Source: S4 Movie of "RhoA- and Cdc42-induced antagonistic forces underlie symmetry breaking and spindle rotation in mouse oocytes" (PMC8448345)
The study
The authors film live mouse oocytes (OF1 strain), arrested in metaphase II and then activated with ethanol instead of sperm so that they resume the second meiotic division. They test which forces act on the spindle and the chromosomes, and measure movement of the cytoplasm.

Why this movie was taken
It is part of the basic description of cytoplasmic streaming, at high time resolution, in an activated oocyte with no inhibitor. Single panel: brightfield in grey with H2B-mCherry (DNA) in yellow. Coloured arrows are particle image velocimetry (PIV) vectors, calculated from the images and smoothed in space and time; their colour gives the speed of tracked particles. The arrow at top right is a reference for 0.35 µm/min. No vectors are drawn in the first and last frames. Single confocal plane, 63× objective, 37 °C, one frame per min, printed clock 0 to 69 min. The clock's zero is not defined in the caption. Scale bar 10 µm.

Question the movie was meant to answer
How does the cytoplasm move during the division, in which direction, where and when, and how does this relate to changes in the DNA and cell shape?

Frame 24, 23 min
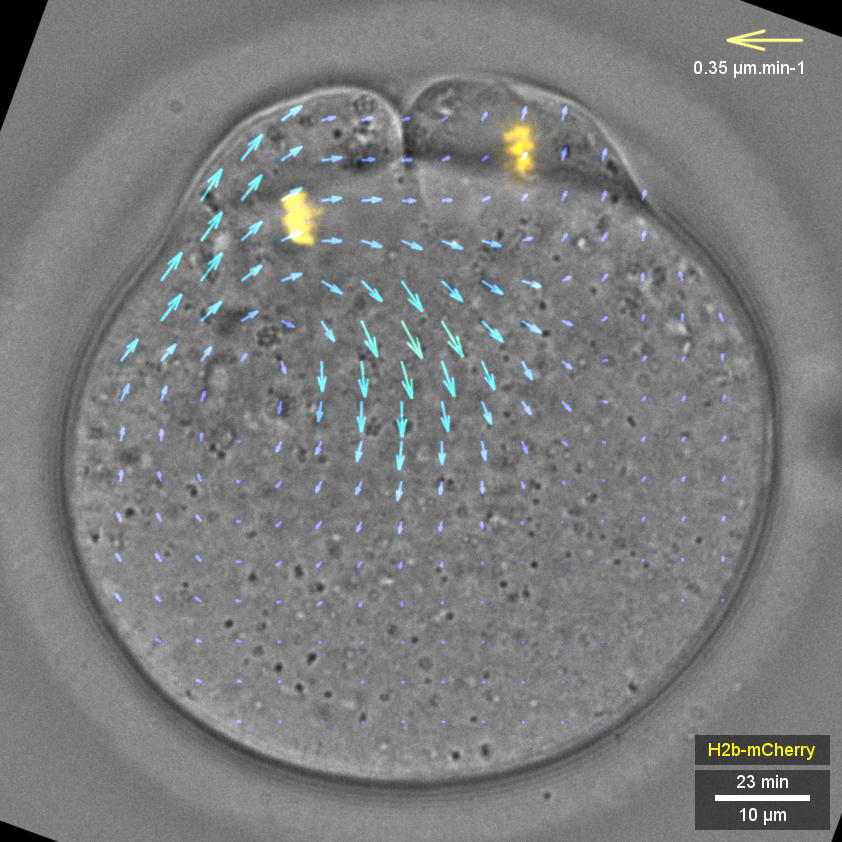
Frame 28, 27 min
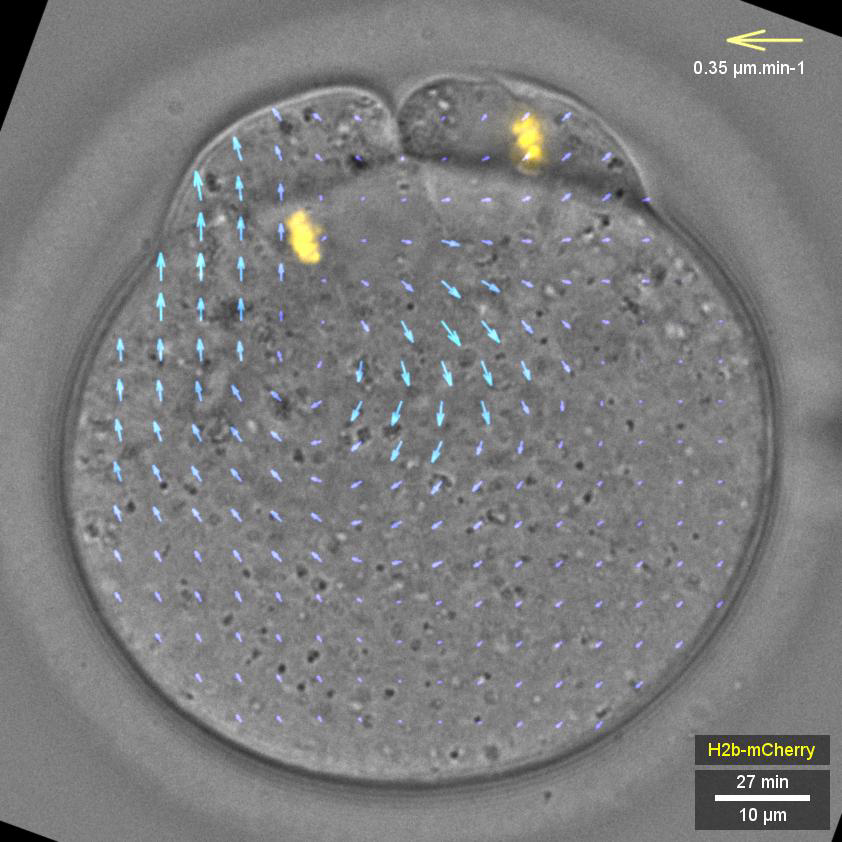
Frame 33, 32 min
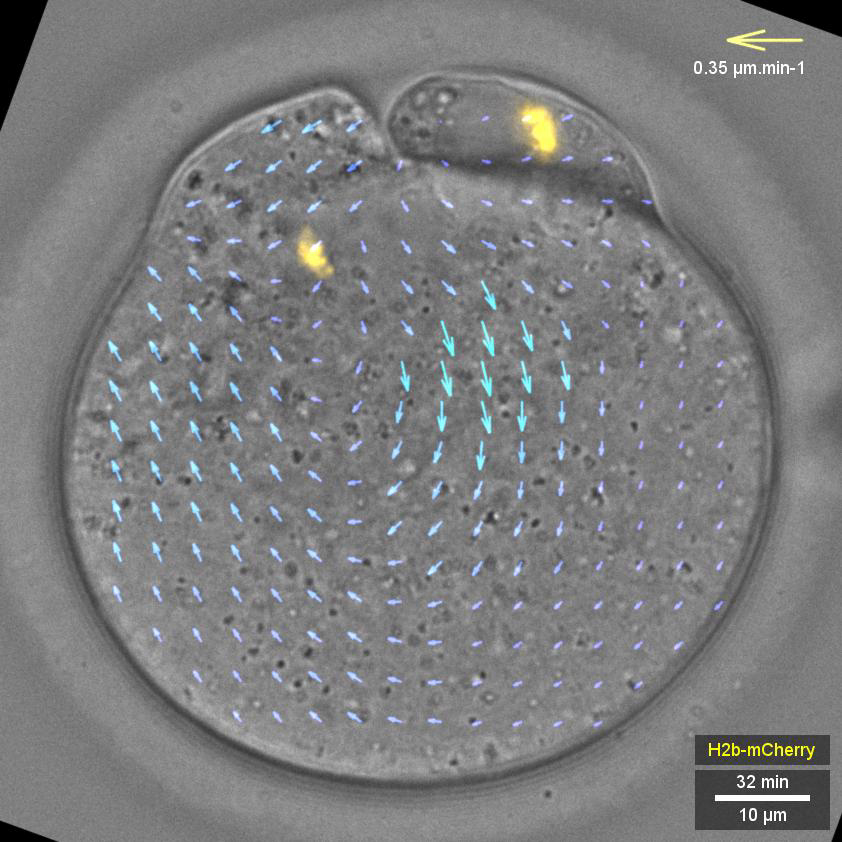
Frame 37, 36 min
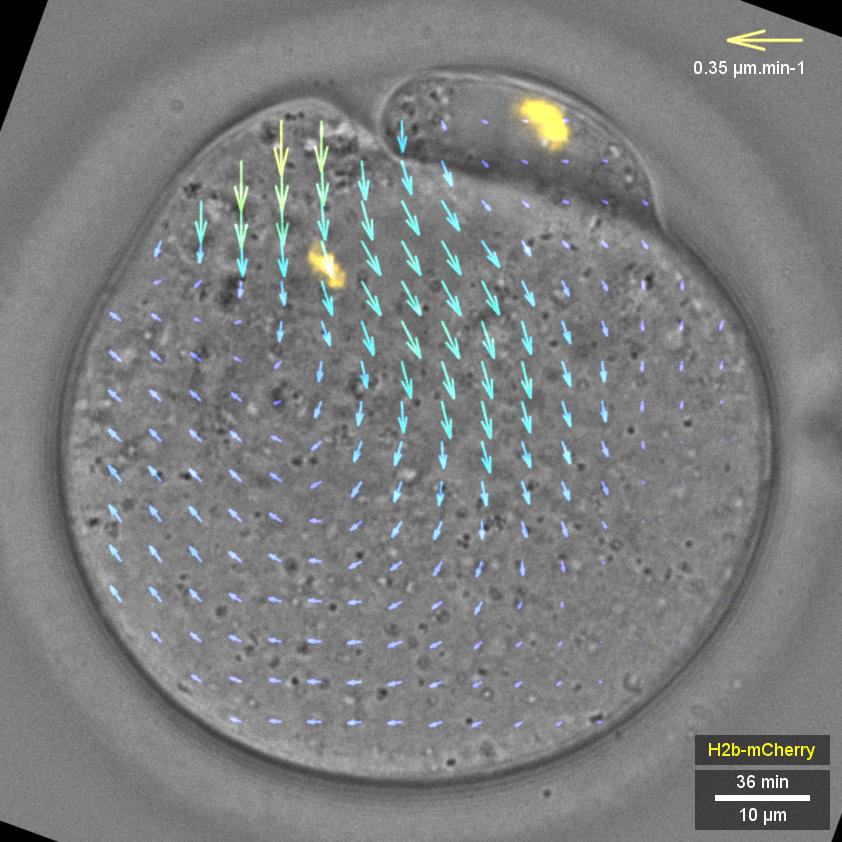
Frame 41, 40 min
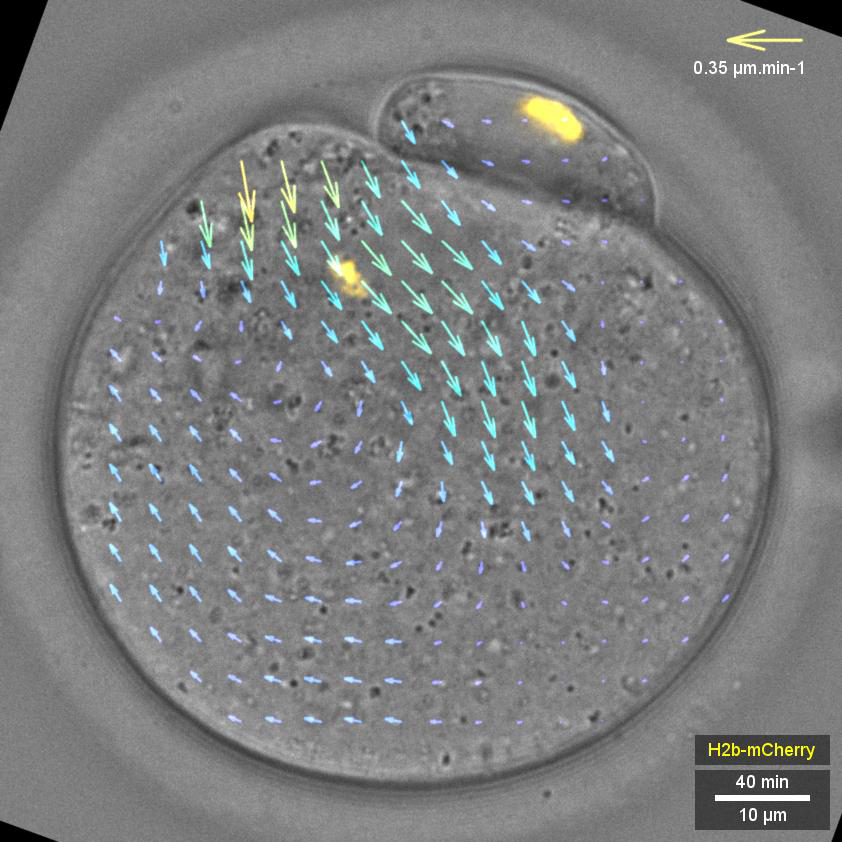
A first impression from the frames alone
The losing bulge swells before it collapses, minutes after its chromatin starts to leave. The set begins sinking at 15-18 min, yet flank cytoplasm still flows into its bulge and the bulge widens until about 27 min. Flow turns inward only around 32 min, and the height is lost mostly at 37-46 min. A simple loss of support when chromatin leaves should deflate it sooner. Slow decay of a Ran-GTP or Cdc42-dependent actin cap, followed by recovery of myosin tension, could give the delay. Pressure from the contracting furrow filling a soft cap is an alternative for the swelling. None of these molecules is labelled.

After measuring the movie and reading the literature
Losing bulge outlives its chromosomes, then collapses
In a dividing mouse egg, the surface bulge over the retained chromosomes keeps its height and spreads sideways for about 15 minutes after they start to sink, then flattens; in the three eggs measured this began with the chromosomes roughly 13-17 µm below the surface, which is compatible with the distance-dependent signal the authors already proposed.

What could not be tested comes first: no movie gives bulge volume, and no movie I opened manipulates chromatin distance or labels Ran, Cdc42 or myosin. The cause of the collapse is therefore inferred.

When the activated oocyte divides, each set of chromatids raises a bulge at the surface; one becomes the polar body and the other is lost. The first reader noticed that the losing bulge does not deflate when its chromatin begins to sink. That is right. In S1 Movie, the same oocyte without arrows, the inner set starts to sink at 17 min, yet the bulge top stays level until about 29 min and most height goes at 37-45 min. The flank shoulder moves outward by 2.3 µm, peaking at 32-33 min, while the furrow side shrinks. The bulge broadens and shifts sideways without growing taller. Sectional area rises by 30-40 µm2 in this single plane. My own PIV shows flank cytoplasm moving up until about 36 min and bulge contents turning clearly inward from 34 min.

Persistence followed by collapse holds in 3 of 3 scorable oocytes; net sectional growth in 1 of 3. In S2 area is nearly constant after 18 min and the bulge is displaced. In S8 it narrows as it peaks.

Is slow cap decay needed? Not clearly. The lag is about 15 min here and 5 min in S2, while collapse starts with chromatin 13-17 µm deep in 3 of 3. The paper puts the anaphase II myosin peak at 13.5 ± 1.8 µm from DNA, with actin decreasing with distance and myosin II invading the collapsing protrusion. Support while chromatin is near, contraction when it is not, is the simplest account. But my range was drawn after the fact, the main oocyte lies outside the reported distance, and 6-10 min of its delay remain unexplained, so a time-dependent decay is not excluded. In S8, the one oocyte with labelled actin, the cap fades from 20-22 min, before height is half lost at about 28 min.

The paper covers most of this. S1 Fig D plots this bulge flat and then collapsing, Fig 4C plots distance against cap actin, and the Discussion suggests myosin ring contraction drives the collapse. An earlier paper suggested that the Cdc42 actin layer prevents polar-body collapse. What I did not find there is the sideways spreading and an explicit lag, small additions from one to three oocytes. I score it as largely already explained.

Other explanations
1. Slow time-dependent decay of a Ran/Cdc42 cap plus later myosin recovery (first reader): would cover the 6-10 min left over in the main oocyte; little delay is left in S2. Not tested, no sensor. About 25% as the main timer; can combine with the distance gate.
2. Furrow pressure or the return branch of the furrow vortex filling a soft cap: supported by flank inflow at 18-24 min with central downflow; against it as sole cause, widening continues to 32-33 min although the paper's plot ends ingression at about 21 min. Contribution to early inflow about 35%.
3. Metaphase-like actin flow toward the persisting cap drives the flank inflow: the paper reports such flow above internalised clusters in controls. About 45%; not separable from rival 2 here.
4. Tilt, out-of-plane movement or the bulge sliding away from the furrow instead of gaining volume. In S2 the shoulder at -130 deg rises 40.1 to 41.9 µm, the furrow side falls 41.3 to 39.1 µm, and area stays 660-672 µm2 from 18 to 28 min. About 50% for the "swelling"; cannot explain the collapse.
5. PIV smoothing artefact: unlikely for direction, since my PIV on arrow-free S1 gives the same inflow and reversal.

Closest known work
PMC8448345 (source, opened, parts read): nearest; same oocyte, delayed collapse plotted and distance-dependent Ran/myosin explanation given. Left over: sideways spreading and an explicit lag.
PMC3690527 (opened, passages): Cdc42-GTP in both protrusions, later only in the PB2; suggests the Cdc42/F-actin layer prevents collapse of the second polar body. Same support idea; the passages read give no timing of the losing bulge.
PMC3179692 (opened, passages): cap protrusion and a unilateral furrow cooperate in rotation, one pole dragged by the protruding cap; no measurement of the losing bulge in the passages read.
Maro et al. 1984 and Wang et al. (ref 32): known here only through the source paper and letters; two actin-rich protrusions with one retracting, and asymmetric Arp2/3, myosin and flow. Not opened; not found in the two relevant searches.

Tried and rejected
Body-circle fit for bulge excess: biased by the non-circular cell, dropped. Bulge-top height after about 38 min is contaminated by the polar-body edge, so fixed-angle radii were used. S6: no clear losing bulge and labels cut the outline, not scored. S8 inner-set distance at 16-20 min is unusable because the clusters merged in the mask; the fixed-threshold outline in S8 may shrink a little as actin dims, and both are projections. First DNA mask too strict, replaced in a check. Against my reading: area growth absent in S2 and S8; S8 bulge narrows; main oocyte outside the reported myosin distance. Volume and causal tests could not be run.

